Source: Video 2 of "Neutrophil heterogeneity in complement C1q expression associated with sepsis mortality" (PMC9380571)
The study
The authors examine neutrophils from septic patients and mice, and test what complement protein C1q made by neutrophils does in sepsis, using blocking antibody, neutrophil-specific knockout and added C1q.

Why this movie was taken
It is the LPS condition in a set of intravital lung movies that also includes a PBS control and LPS plus C1q. A living mouse is imaged through a pulmonary window 18 h after LPS, used as a model of sepsis-induced acute lung injury; no C1q is given. The strain is not stated for this movie. Neutrophils are labelled with injected anti-Ly6G (red), blood vessel endothelium with anti-CD31 (green), and flowing blood plasma with FITC-dextran (blue); these are display colours. Single panel, after an opening title card. Scale bar 50 µm. A clock is printed at top left; the caption says time is marked as minutes, but whether it reads minutes:seconds or hours:minutes is unsure. The frame interval is not stated for this movie.

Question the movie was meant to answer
Where are neutrophils in the lung microcirculation after LPS, how do they behave, and how does blood flow look around them?

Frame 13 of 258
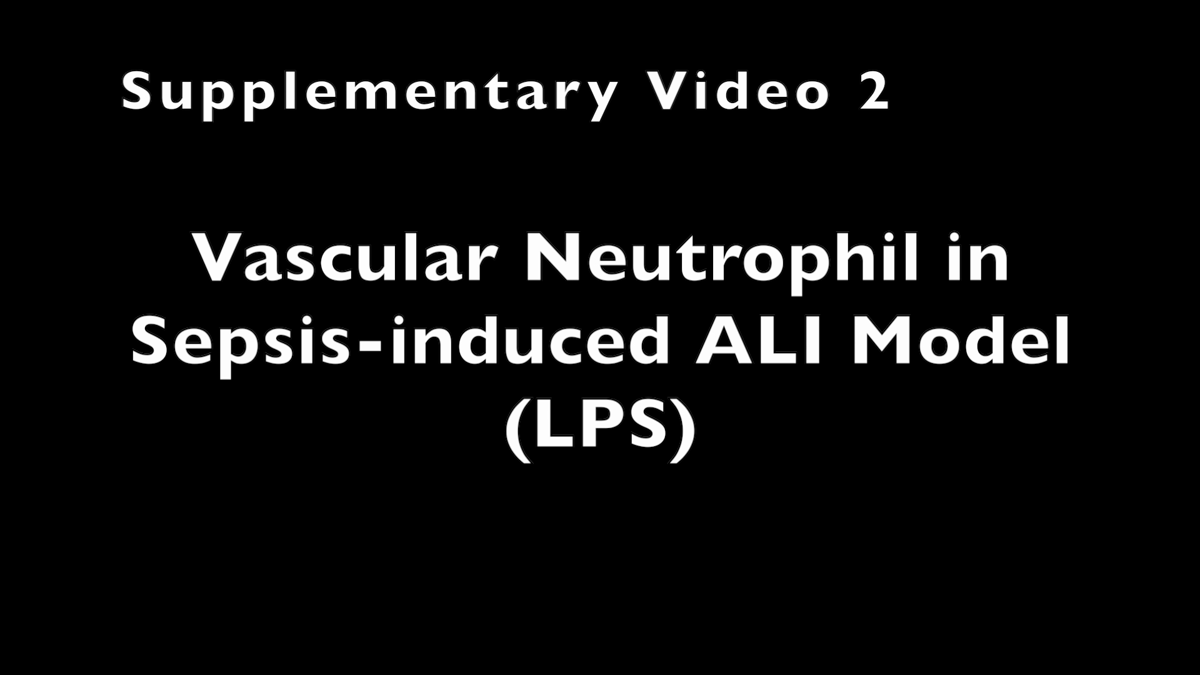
The system is the pulmonary microcirculation of a living mouse, where a dense mesh of capillaries wraps the air sacs and blood passes within a micrometre or so of air. Many capillary segments are narrower than a neutrophil, so even in healthy lungs neutrophils must deform to pass, and a sizeable pool lingers there. LPS is known to activate endothelium and macrophages through TLR4. Neutrophils then stiffen as their actin reorganises and adhere more firmly through integrins, so they tend to be held in the capillaries, where they can obstruct flow and injure the barrier with proteases and oxidants.

The movie looks at this 18 h after LPS, when the inflammatory response should be well established. Anti-Ly6G marks neutrophils, anti-CD31 outlines the endothelium, and FITC-dextran fills the plasma that is still perfused, so vessels lacking dextran would suggest poor flow. No C1q is added, making this the injured reference for the PBS and C1q-treated lungs.

This frame is only the title card, naming vascular neutrophils in the LPS model. It shows no tissue, so neutrophil number, arrest and perfusion cannot yet be judged; sequestration is an expectation to test, not an observation.

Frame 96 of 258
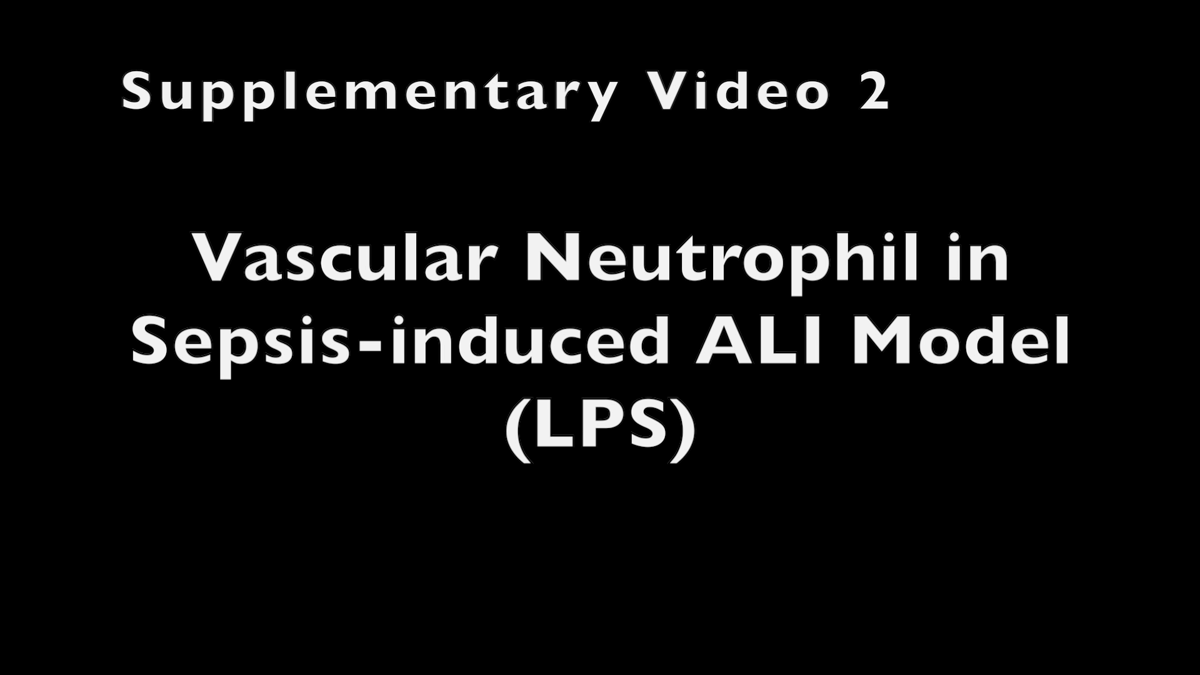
The lung has not yet come into view: the title card is still showing, so this interval says nothing about neutrophils, endothelium or plasma flow, and no biological time can be assigned to it. Whether neutrophils are held in the capillaries 18 h after LPS therefore remains untested.

When tissue appears, the useful distinction will be between neutrophils that stay at one spot along the CD31-lined wall, those that crawl, and those that pass through with the blood. A capillary segment without dextran beside a stationary neutrophil would fit obstruction, although a vessel leaving the focal plane could look similar, and dextran filling alone would not prove that plasma is moving.

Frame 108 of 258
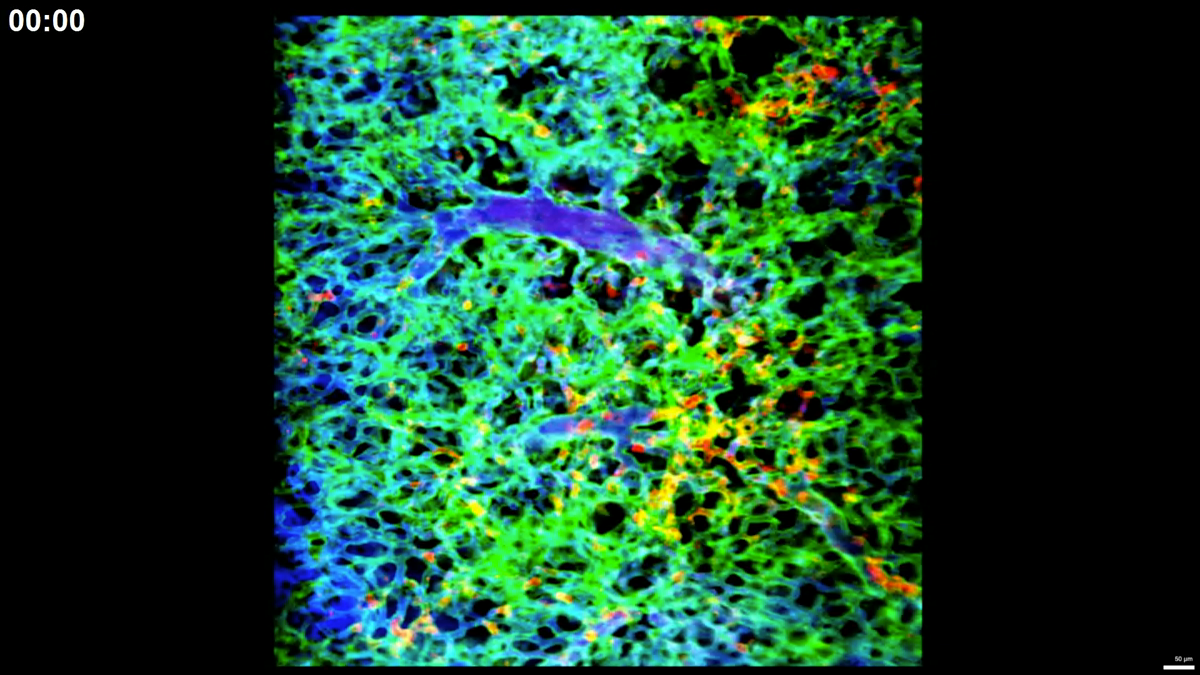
Eighteen hours after LPS, many neutrophils sit within the lung's capillary mesh, with a few in larger vessels. In this first view of tissue (clock 00:00), most Ly6G signal overlaps the CD31-lined segments that surround the dark air spaces, which fits cells inside or against capillaries, although overlap in projection cannot exclude some that have left.

Their distribution is patchy: neutrophils are scattered singly across much of the bed but crowd around the end of the smaller dextran-filled vessel. A third vessel lies beyond that crowd, about 40 µm across and so as wide as the smaller one. It still carries dextran along most of its length, with Ly6G-positive groups mainly at its two ends.

Dextran fills the two brighter wide vessels and the capillaries on one side, yet is weak in much of the neutrophil-rich side. The companion PBS lung also dims toward one side, but less steeply, so uneven depth or illumination probably explains part of this. Clustered cells may be slowing plasma entry, but many dextran-poor capillaries hold few neutrophils, so upstream blockage or vasoconstriction are alternatives. If anti-CD31 was also delivered by blood, these segments were perfused earlier. One time point cannot separate arrest from transit.

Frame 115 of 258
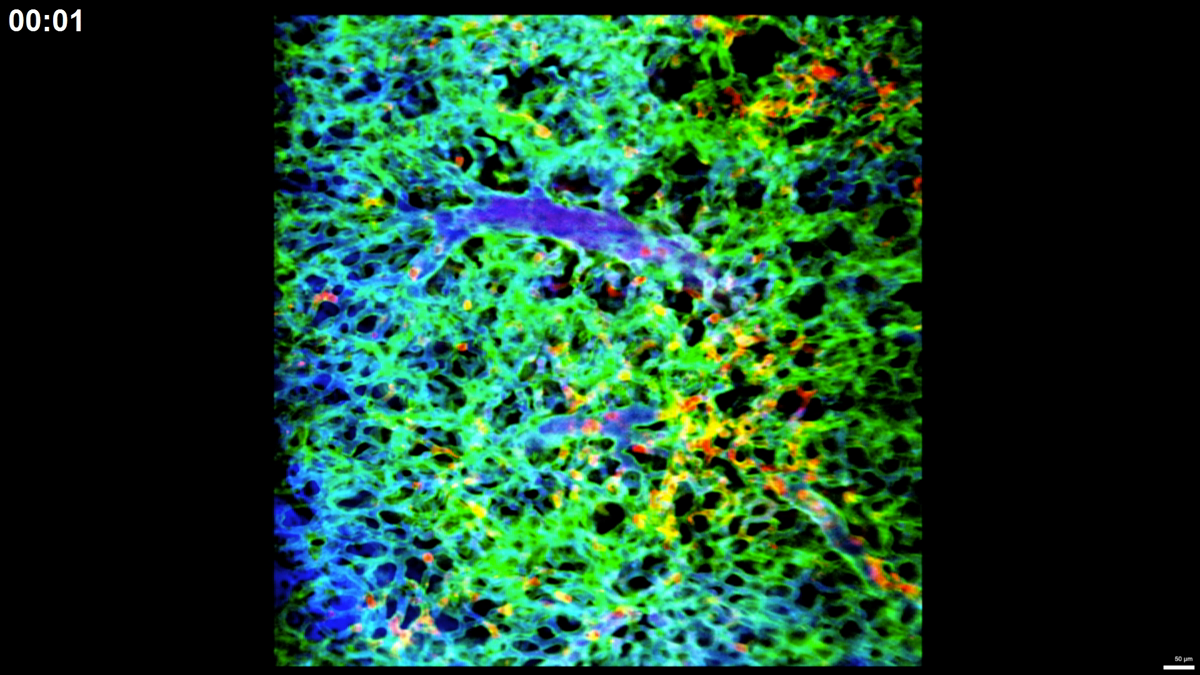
Most neutrophils stay put over this first clock step, so the neutrophil-rich regions behave as held cells rather than a passing stream. The crowded groups beyond the smaller dextran-filled vessel and many single cells in the capillary mesh keep their places, as expected if stiffened neutrophils are wedged or integrin-bound, although these frames cannot separate those two causes. Whether the step is a second or a minute is unsure, so this shows persistence, not yet firm arrest.

A minority do change. Ly6G signal shifts slightly within both wider vessels, a neutrophil becomes conspicuous in a side branch of the larger one, and another appears beside an air space above it. These cells could be crawling, rolling or newly delivered by blood, and two time points cannot link their identities.

The dextran pattern is essentially unchanged, so the dextran-poor region is not a momentary gap in filling. That still does not show that plasma is moving in the filled vessels or blocked in the others.

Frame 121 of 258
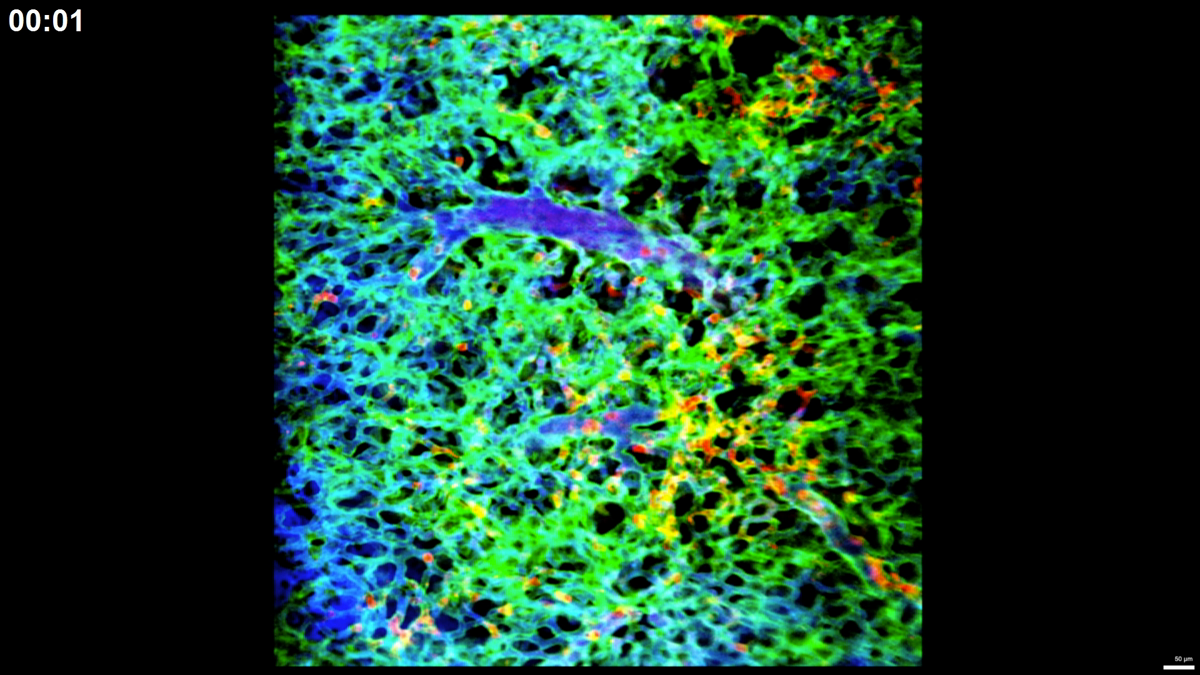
The lung shows no new behaviour here: the clock stays at 00:01 and neutrophils, endothelium and dextran are unchanged, so this is the same recorded time point held on screen. The stillness of the neutrophils therefore adds no evidence for arrest, and the unchanged dextran says nothing about whether plasma is flowing.

The held view does show where the next time point will be most informative. The smaller dextran-filled vessel is several neutrophil widths across, so the Ly6G-positive cells within its outline cannot be wedged there as single cells. If they keep their places, adhesion to the wall or to one another would be the likelier explanation, unless they lie in capillaries above or below it. In the narrow capillary segments, by contrast, stiffening alone could hold a neutrophil, so persistence there would not distinguish trapping from integrin binding.

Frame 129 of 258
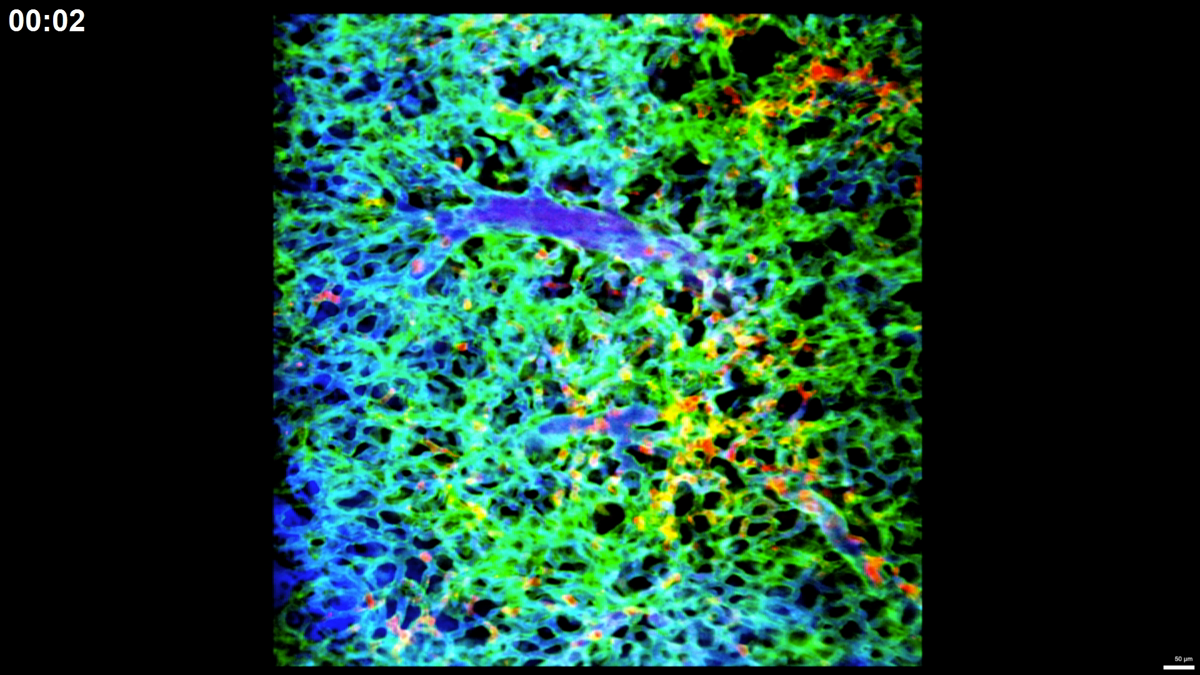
The neutrophils now divide by vessel type: those in narrow capillaries mostly hold still, while several in wider channels shift. Many singles and the crowd beyond the smaller dextran-filled vessel persist into the new time point (00:02), strengthening the case for retention there.

Within the smaller vessel, however, the Ly6G-positive cells rearrange, with the main signal about a cell length nearer the crowd. Two in the side branch lie slightly nearer the larger vessel. In the third vessel beyond the crowd, the Ly6G group at the far end splits and a gap opens within it, while Ly6G extends a little farther into the still dextran-filled lumen from the crowded end. If these are the same cells, the short steps fit crawling, measured at about 10 µm per minute in healthy mouse lung (PMC11615809), or rolling if the clock counts seconds. Replacement by newly arriving cells remains possible. Plasma-borne neutrophils would normally travel much farther, so wall contact is probably slowing them.

Dextran distribution barely changes, so the local rearrangements bring no visible improvement in filling of the dextran-poor capillaries.

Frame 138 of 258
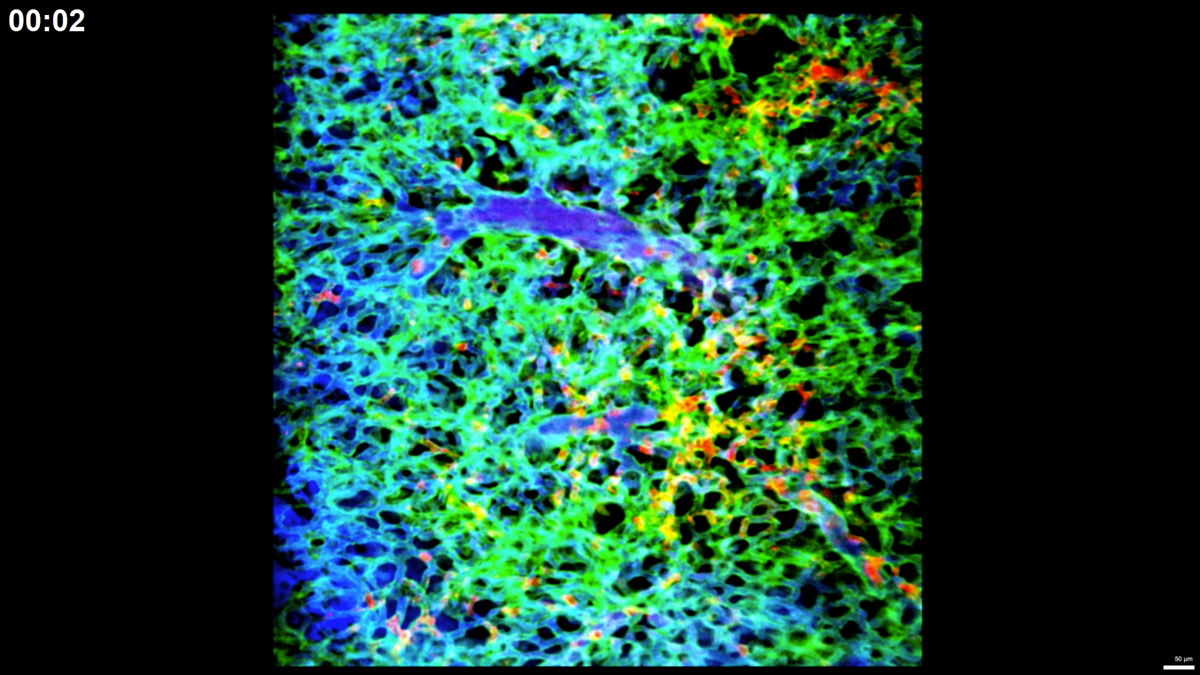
The lung adds no new behaviour here. The clock stays at 00:02 and every neutrophil, capillary and dextran-filled vessel is unchanged, so this is the same time point held on screen and not further evidence of arrest.

The held view does help with the wide vessels. The larger one carries a diffuse anti-Ly6G haze mixed with its dextran and few distinct cells. The smaller one has a haze of similar strength beneath its discrete neutrophils, where brighter dextran makes it less obvious. A haze at least as strong fills a wide vessel in the companion PBS lung, which holds few neutrophils, so it is probably unbound antibody in plasma or dextran signal entering the Ly6G channel. It should not be read as a stream of fast neutrophils.

The sampling still limits the reading of mobile cells: widely spaced time points favour neutrophils that are held or slow, so freely flowing ones may be undercounted.

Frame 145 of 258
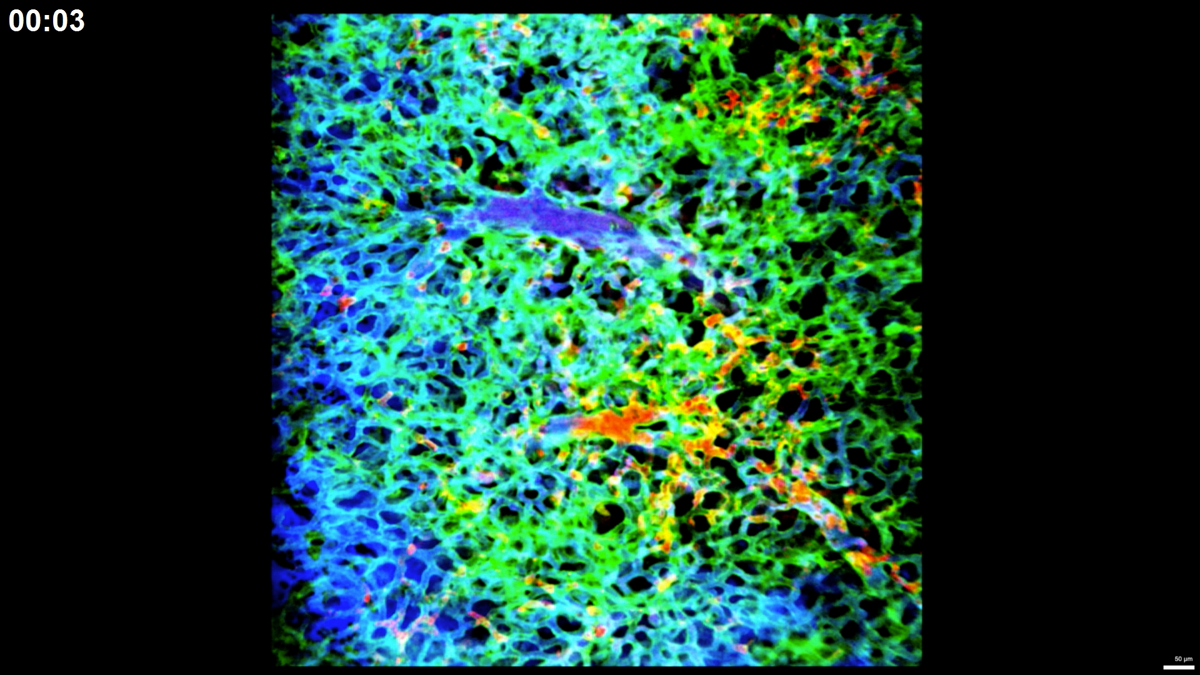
A dense mass of Ly6G-positive material, probably dozens of neutrophils packed together, now fills much of the smaller vessel within one clock step. It spans more than 100 µm against the existing crowd and replaces the dextran there, leaving plasma visible mainly at the opposite end. Crawling cells could hardly gather this fast, so bulk delivery by blood or a loose clump drifting in is likelier. If flow runs toward the crowd, the held neutrophils may be stopping new arrivals and making the vessel back up. Platelets or NETs could bind such a clump, but neither is labelled. Capillary texture also changes, so a small depth shift may contribute, but this lumen was plainly full of dextran one step earlier.

The third vessel gains neutrophils in the same step: Ly6G now covers nearly half of its lumen, up from about a fifth, with dextran still between the cells. Two vessels are therefore loading at once, which fits a surge of arriving cells better than one local obstruction.

Elsewhere, several capillary neutrophils keep their places, while the group in the upper neutrophil-rich region becomes more scattered. Dextran looks stronger in some peripheral capillaries, perhaps from altered flow or focus. The earlier emphasis on crawling and rolling was too narrow for these vessels. Whether the mass is a lasting plug depends on whether it stays.

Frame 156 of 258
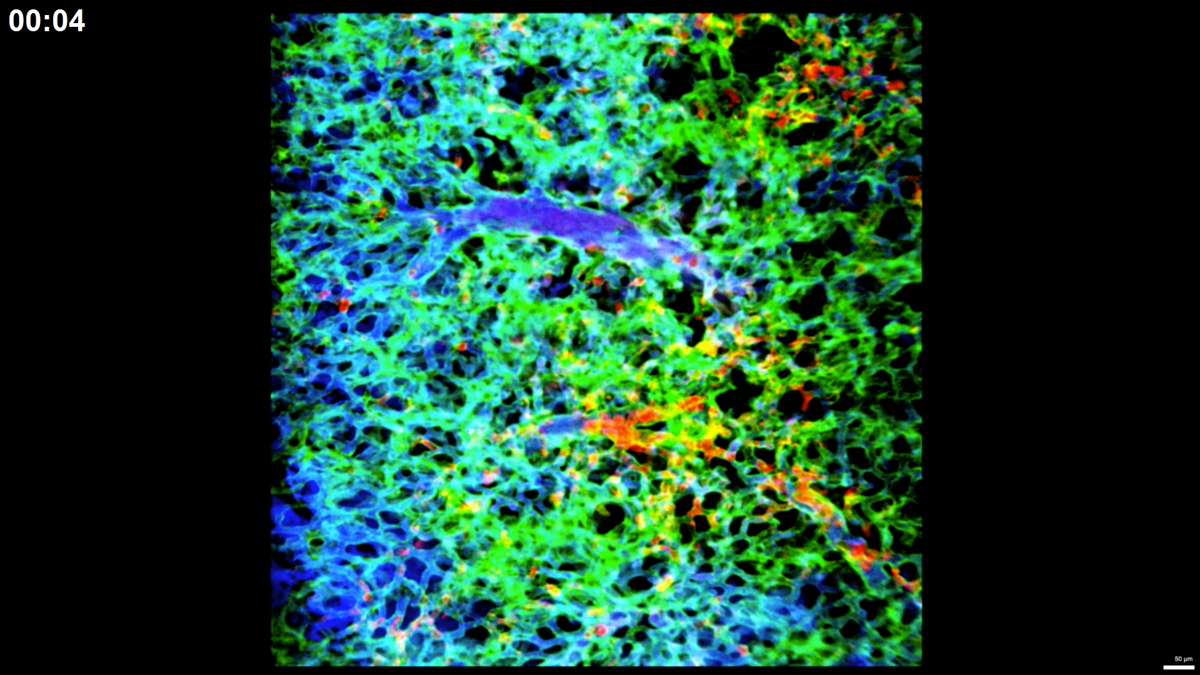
The neutrophil mass in the smaller vessel persists into the next time point (00:04), so it was not just a clump caught in passing, but it has shortened. Its trailing edge has drawn back about 20 µm toward the crowd, dextran reoccupies that stretch, and Ly6G signal now forms prongs along the branches at the vessel's end. This fits neutrophils packing against the fork or being pushed slowly into narrower branches by flow toward the crowd, with plasma following. Flow direction is still inferred, and returning dextran does not show that plasma gets through.

Elsewhere retention is partial: several single capillary neutrophils keep their places, whereas Ly6G signal thins above the smaller vessel's end and regroups in the upper neutrophil-rich region without covering more of it. The third vessel keeps its neutrophil groups, with dextran between them. Distinct neutrophils also appear at the narrowing end of the larger vessel, perhaps slowed along its wall. Capillary texture changes too, so a depth shift could explain some gains and losses.

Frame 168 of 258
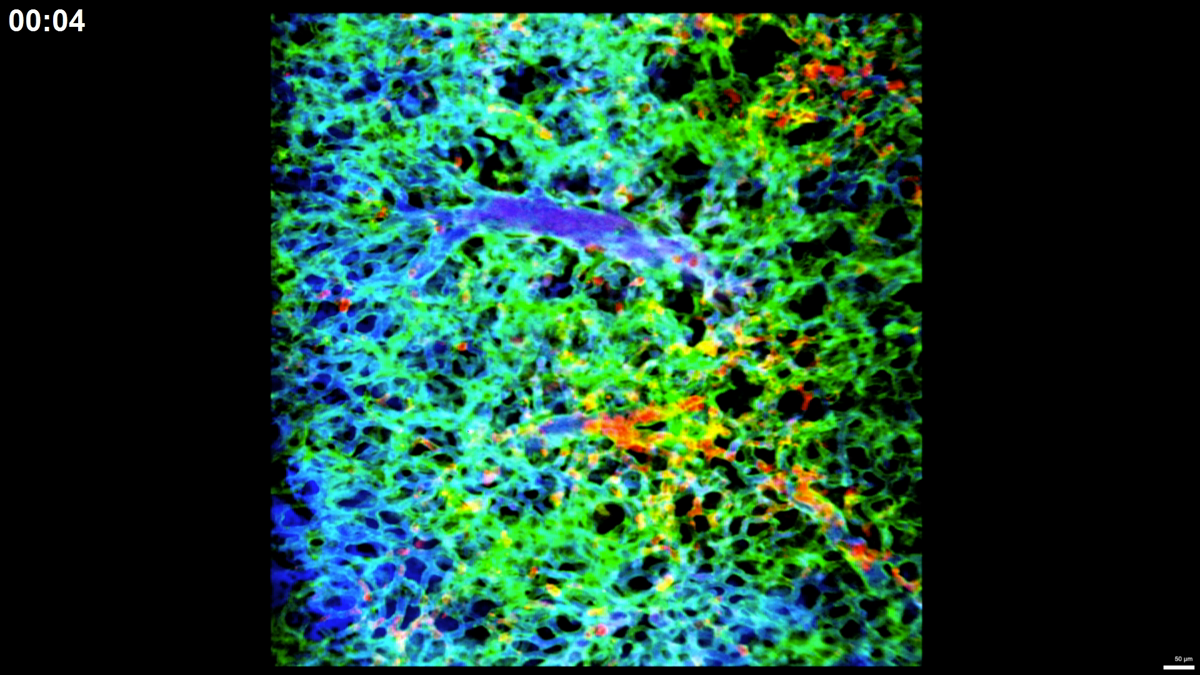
The lung shows no new behaviour here. The clock stays at 00:04 and neutrophils, endothelium and dextran are unchanged, so this is the same time point held on screen and adds nothing to how long the neutrophil mass lasts.

The held view gives more detail on the mass. It ends in a fairly abrupt border with dextran and shows little dextran within it, so its shortening could be neutrophils packing down against the fork as flow presses on them, which would raise resistance rather than relieve it.

In the third vessel, beyond the crowd, dextran lies between neutrophil groups. Plasma therefore fills part of that lumen, as it has since the first view, although it could be standing still there. The next time point can help: continued shortening of the mass with cells advancing along the branches would favour passage, and a fixed border would favour a plug.

